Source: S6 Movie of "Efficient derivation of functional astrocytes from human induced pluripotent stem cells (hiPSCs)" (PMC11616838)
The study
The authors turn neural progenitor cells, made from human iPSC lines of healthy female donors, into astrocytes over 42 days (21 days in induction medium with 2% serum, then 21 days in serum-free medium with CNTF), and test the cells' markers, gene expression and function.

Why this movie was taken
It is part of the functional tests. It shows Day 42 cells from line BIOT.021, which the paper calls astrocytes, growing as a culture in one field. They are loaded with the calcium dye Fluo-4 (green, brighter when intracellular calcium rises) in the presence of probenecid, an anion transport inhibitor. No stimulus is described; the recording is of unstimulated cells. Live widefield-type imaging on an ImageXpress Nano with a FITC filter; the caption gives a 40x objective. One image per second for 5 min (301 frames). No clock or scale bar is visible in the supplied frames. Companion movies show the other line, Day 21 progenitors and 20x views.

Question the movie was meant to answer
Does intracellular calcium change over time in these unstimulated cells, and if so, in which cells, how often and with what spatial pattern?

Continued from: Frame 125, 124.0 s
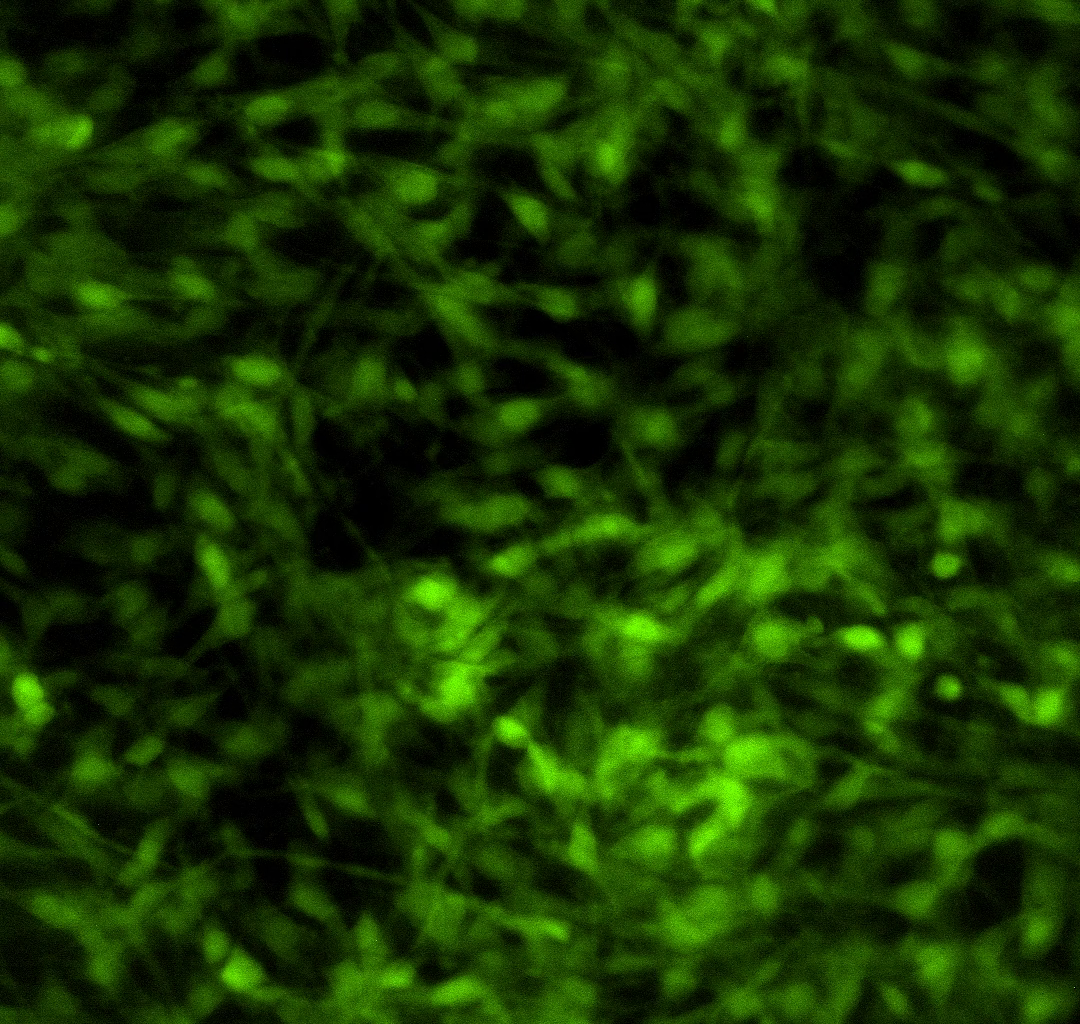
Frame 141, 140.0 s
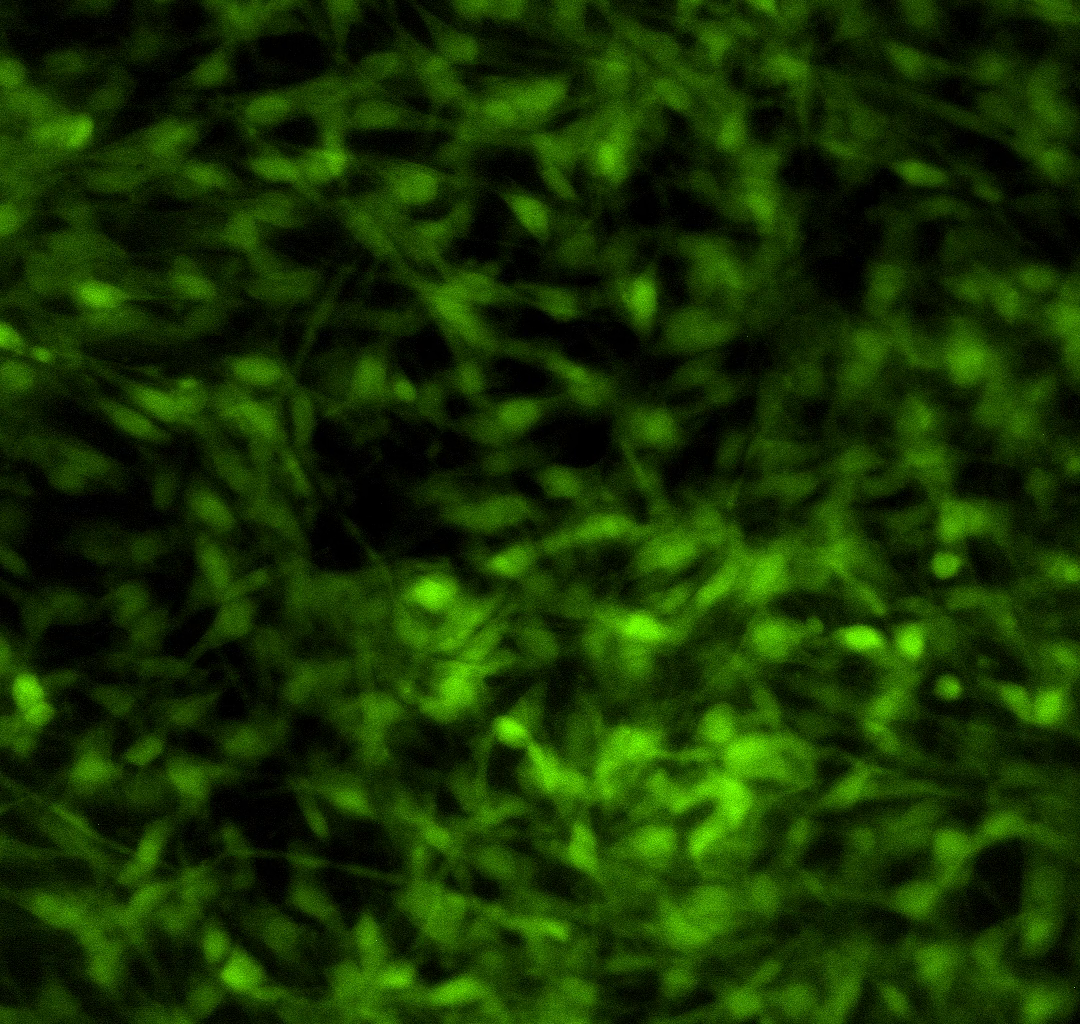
Calcium clearance now outweighs new rises, as the culture-wide elevation crests. The elongated soma left of the bright flatter cells peaks near 122 s, stays high to about 127 s and has lost more than half of its rise by 140 s. Its width at half height is about 22 s, whereas the small elongated soma that peaked near 60 s was above half height for more than 50 s. Clearance by SERCA and plasma-membrane pumps, or the length of calcium release, therefore probably differs between cells. The cell body below it had only a weak rise and dims little.

The repeated event in the upper right flatter cells peaks at about 127 s and begins to recover. The bright flatter cells above the soma at the left end of the large cluster dim mainly in their lower part, while the bright soma at their top falls only slightly. This favours separate calcium control in adjacent cells and argues against general dye bleaching. A small soma at the upper edge of the central dark gap brightens modestly, and a spindle-shaped soma in the lower middle peaks near 137 s. No sharp front crosses the culture.

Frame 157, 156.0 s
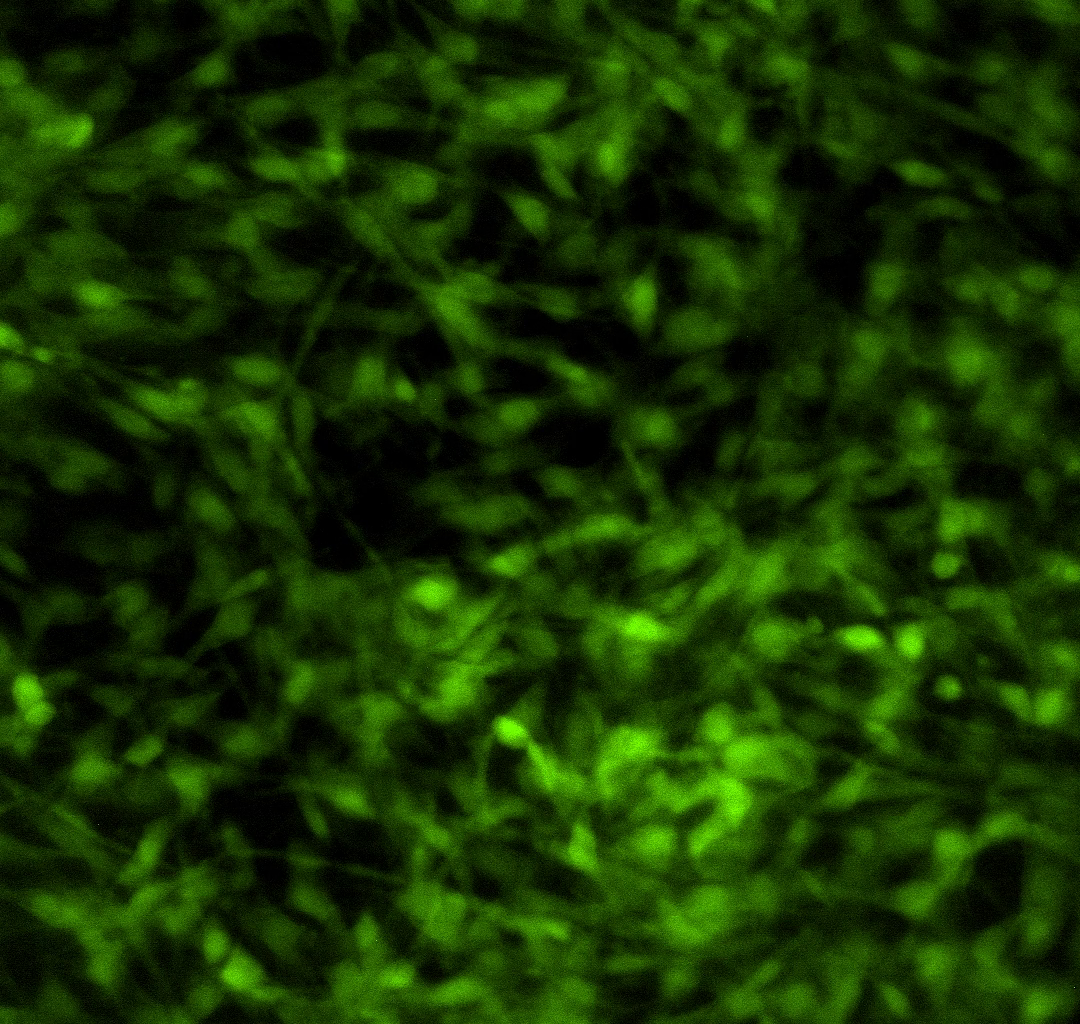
A new spontaneous calcium transient begins in one small oval soma left of the bright flatter cells. It is barely distinct at 140 s, climbs within about 5 s to a peak near 147 s, and has lost about a third of that rise by 156 s. A rapid rise and prompt, slower decay again fit regenerative IP3-driven ER release, with calcium entry as an alternative. The elongated soma that peaked near 122 s lies several cell widths higher and is still fading as this one fires, so these are two different cells, not one firing twice.

The cells immediately beside the oval soma show no matching rise, so this release stays confined. Elsewhere recoveries lead: the elongated soma reaches near baseline, the spindle-shaped soma in the lower middle falls quickly, and the bright flatter cells keep dimming. The rounder soma above the upper right flatter cells makes another small rise by 156 s. The small soma at the upper edge of the central dark gap keeps brightening slowly. The upper compact round cell takes a second step down and the lower one declines smoothly, while no sharp front crosses the culture.

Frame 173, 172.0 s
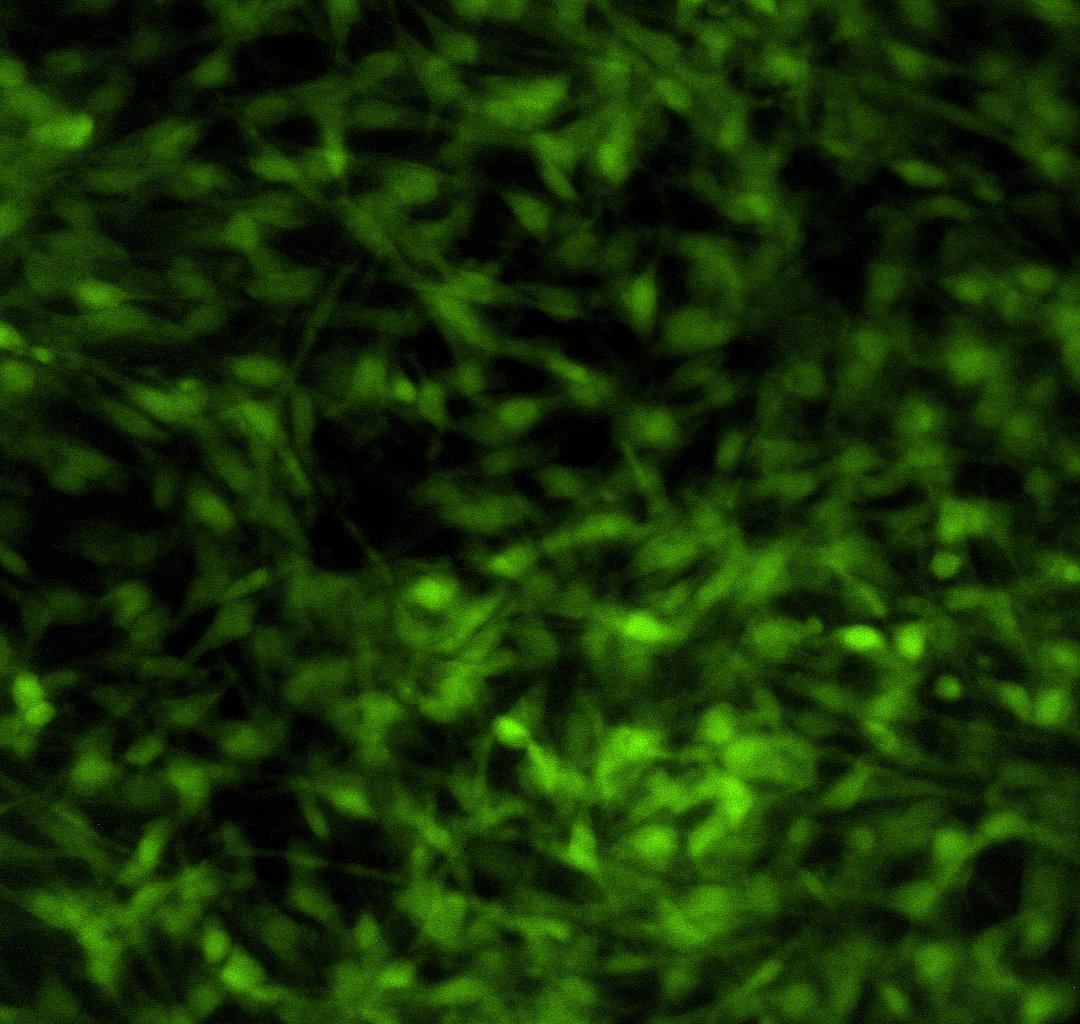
Calcium is cleared from the small oval soma left of the bright flatter cells. Its decay is continuous from the peak near 147 s; it falls to half height by about 161 s and is close to its neighbours soon after, so the whole event is about 19 s wide at half height. That resembles the elongated soma's event near 122 s and suggests that release or entry stops early, leaving SERCA and plasma-membrane pumps to restore baseline.

Meanwhile, an oval soma at the upper edge of the central dark gap becomes distinct by about 169-172 s, beside the smaller soma that has been brightening slowly. A cell near the lower edge of the culture, on the left, rises by about a third and peaks near 169 s. The small elongated soma that peaked near 60 s rises again by 172 s, more weakly. Because it stands alone beside a dark space, this is a clear repeat in one cell: its calcium store can release again after about two minutes.

Most other cells decline, and about twice as many lose signal as gain it. No front links the active cells.

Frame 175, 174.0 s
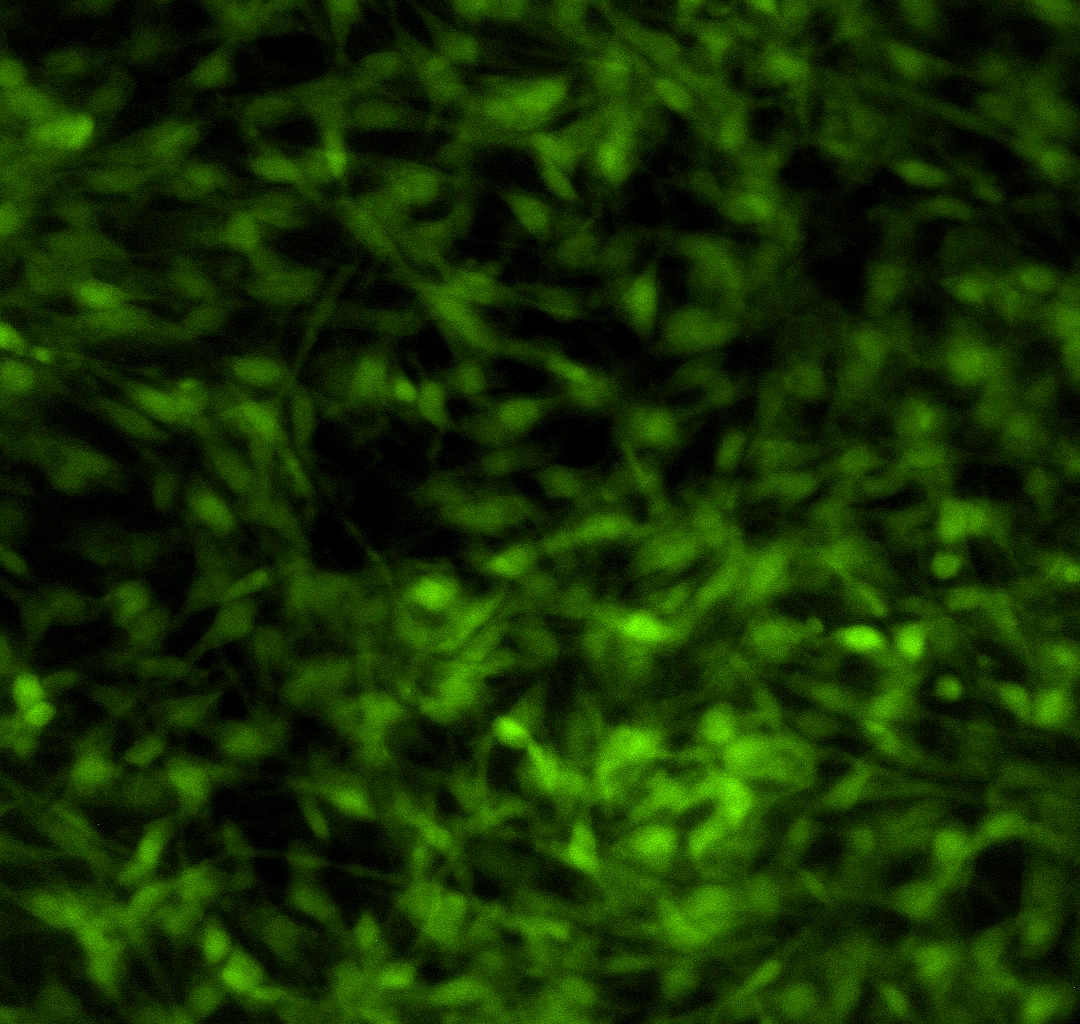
Calcium changes very little over these two seconds: no soma gains or loses as much as 10%. Slow trends already under way simply continue. The oval soma at the upper edge of the central dark gap gains about 6%, so its rise is still growing. A soma near the lower edge also edges upward, while the lower-left cell that peaked near 169 s has started to fall. The bright cluster, the compact round cells and most other somata stay within a few per cent.

That near-stillness is expected from the kinetics seen so far: the fastest rises here take about 5 s and recoveries take many seconds, so two seconds is too short to show most of a transient. It also shows that no fast, synchronous calcium event crossed the culture in this window. The steady signal in the bright cells means only that calcium is near balance between supply and removal, or that the brightness reflects dye loading; this interval cannot separate the two.

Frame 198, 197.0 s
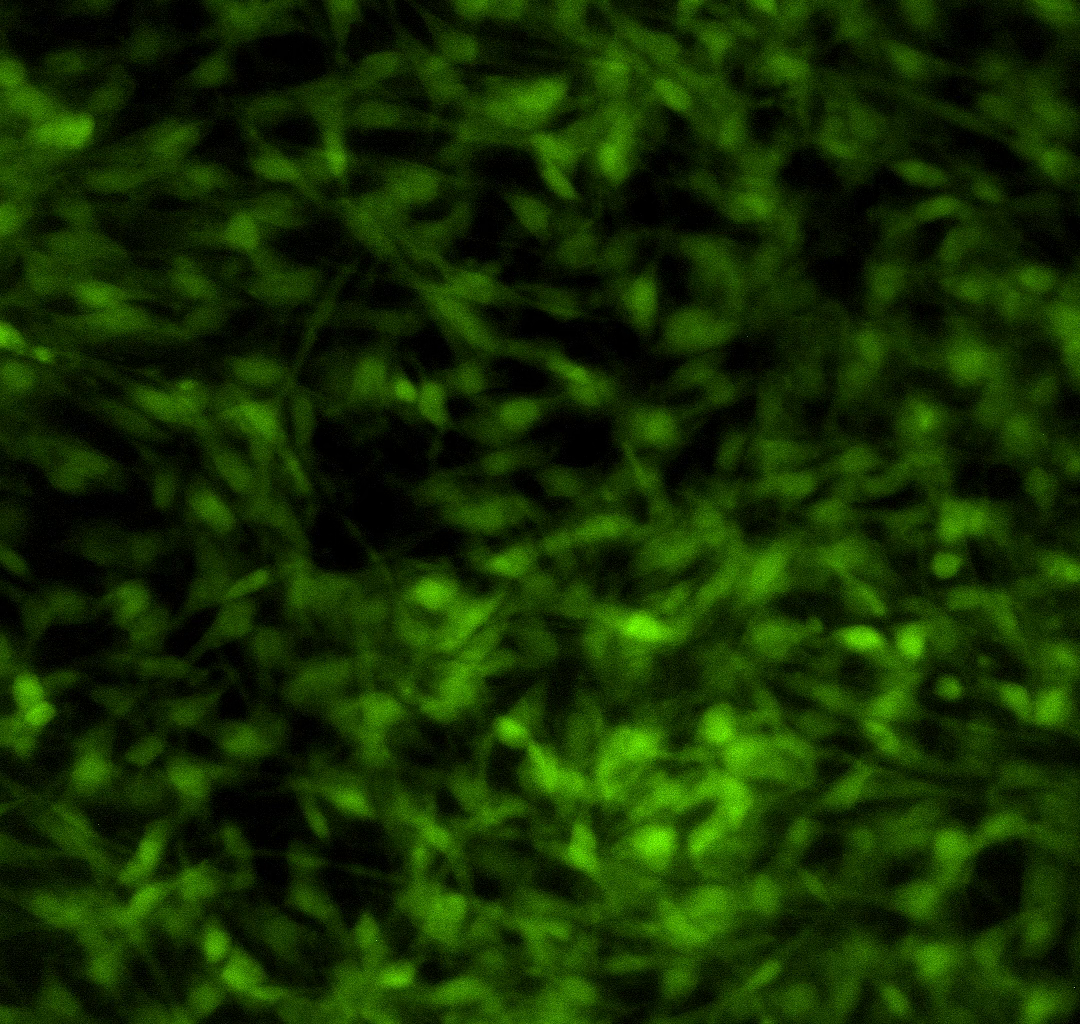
Calcium recovery outnumbers new rises by about four to one, but one cell gives the sharpest event of this interval. A crescent-shaped soma beside a dark gap in the upper right part more than doubles its Fluo-4 between about 179 and 184 s, peaks near 187 s and has lost about half of that rise by 197 s. The same crescent had a slower transient peaking near 108 s, so it repeats after about 80 s. The faster rise this time suggests a more regenerative IP3-driven release, though entry is possible.

The oval soma at the central gap peaks near 183 s and remains well raised, with its small neighbour also high. The lower-left cell that peaked near 169 s returns close to its earlier level, and the small elongated soma ends its second, weaker transient. The soma at the left end of the bright cluster also dims clearly.

A rounded soma in the lower part of the bright cluster climbs from about 174 s and is still rising at 197 s, without a comparable rise across the cluster. Opposite changes in nearby cells argue against illumination drift. The lower compact round cell fades slightly further. No front links these sites.

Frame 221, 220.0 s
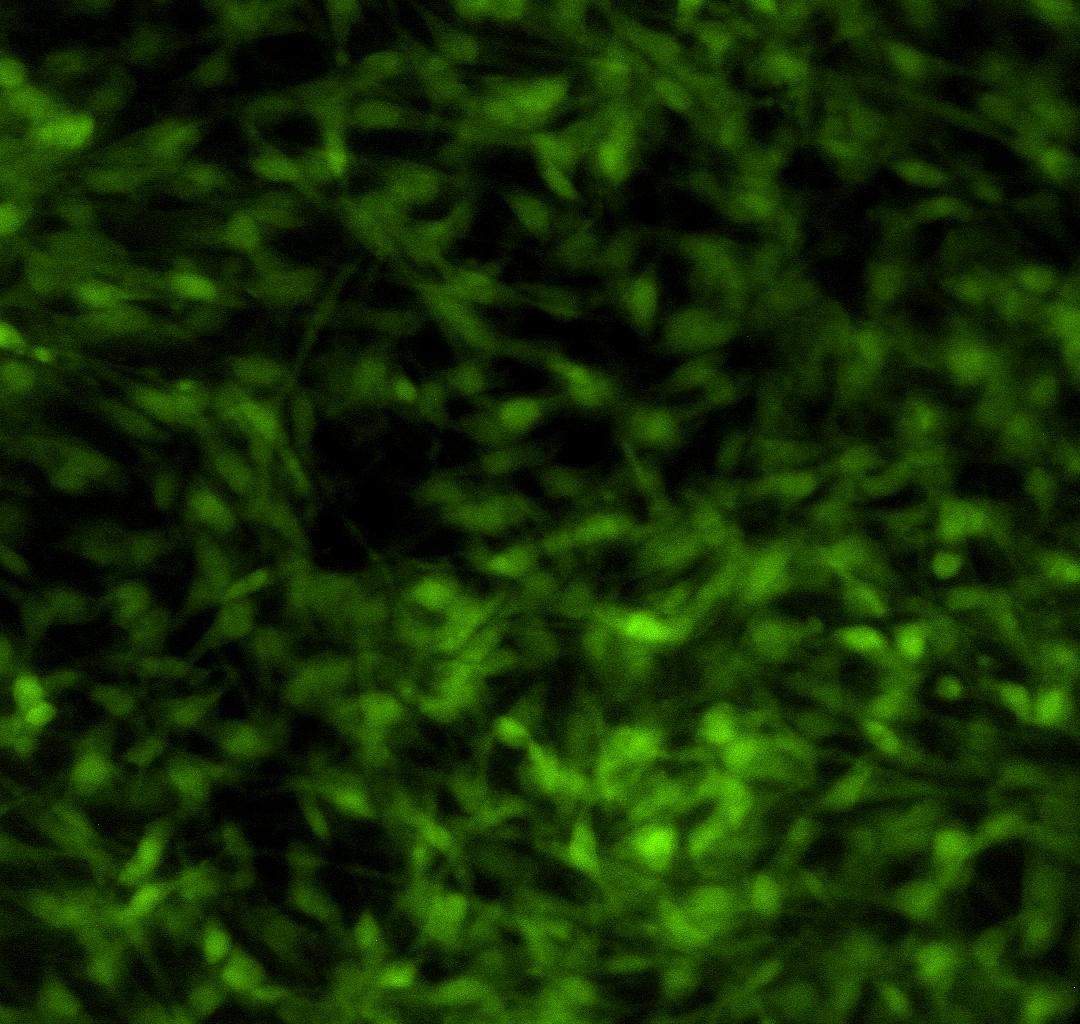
Calcium is falling in most cells that change, while several cells that were active earlier rise again. The oval soma at the upper edge of the central dark gap, which peaked near 183 s, declines slowly to about 205 s, then falls faster and is close to its neighbours by 220 s. Its event is about 37 s wide at half height, so release or entry was probably prolonged before SERCA and plasma-membrane pumps cleared it. Its smaller bright neighbour starts to fall in the same seconds, and the two may be coupled or parts of one cell. The crescent-shaped soma at the upper right returns to baseline.

Farther left, well above the central gap, an oval soma climbs from about 195 s and peaks near 219 s. It had an earlier, broader rise near 95 s. The small rounded cell below the bright cluster also rises again, peaking near 215 s after its first peak at 90 s, and a flat soma at the upper right does the same. These repeats, about two minutes apart, fit store refilling between releases, with entry possible.

The rounded soma low in the bright cluster reaches its highest level near 210 s and starts to decline. No front links the active cells.

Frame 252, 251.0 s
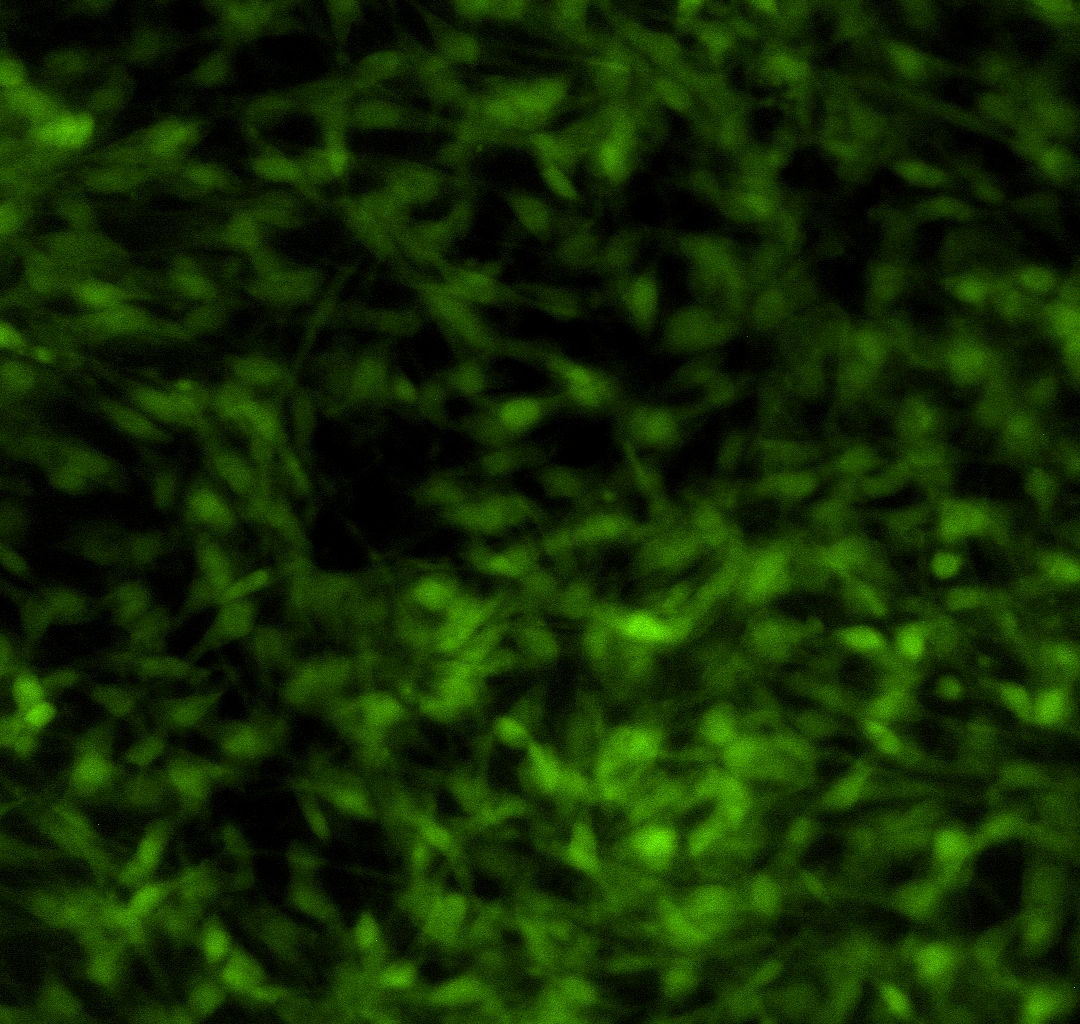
Calcium clearance dominates, while some cells fire a second time and a few distant cells begin separate rises. The oval soma well above the central dark gap falls from its peak near 219 s to half height by about 239 s, giving a width of about 30 s. The small soma at the gap's upper edge dims as well.

The elongated soma left of the bright flatter cells, which fired near 122 s, rises again from about 220 s, doubles by 234 s and is still partly raised at 251 s. The upper right flatter cells make a third, weaker rise at about 232 s, roughly 105 s after their second. Intervals of this length fit store refilling before another IP3-driven release, though entry is possible. A soma just right of the bright flatter cells rises and peaks near 241 s.

On the right side of the upper culture, an elongated soma brightens modestly, and a soma near the lower edge gains about a third. A rounded soma at the upper part of the bright cluster loses signal mainly after 230 s, and the one low in the cluster also declines by about a tenth. No front links these widely separated cells.

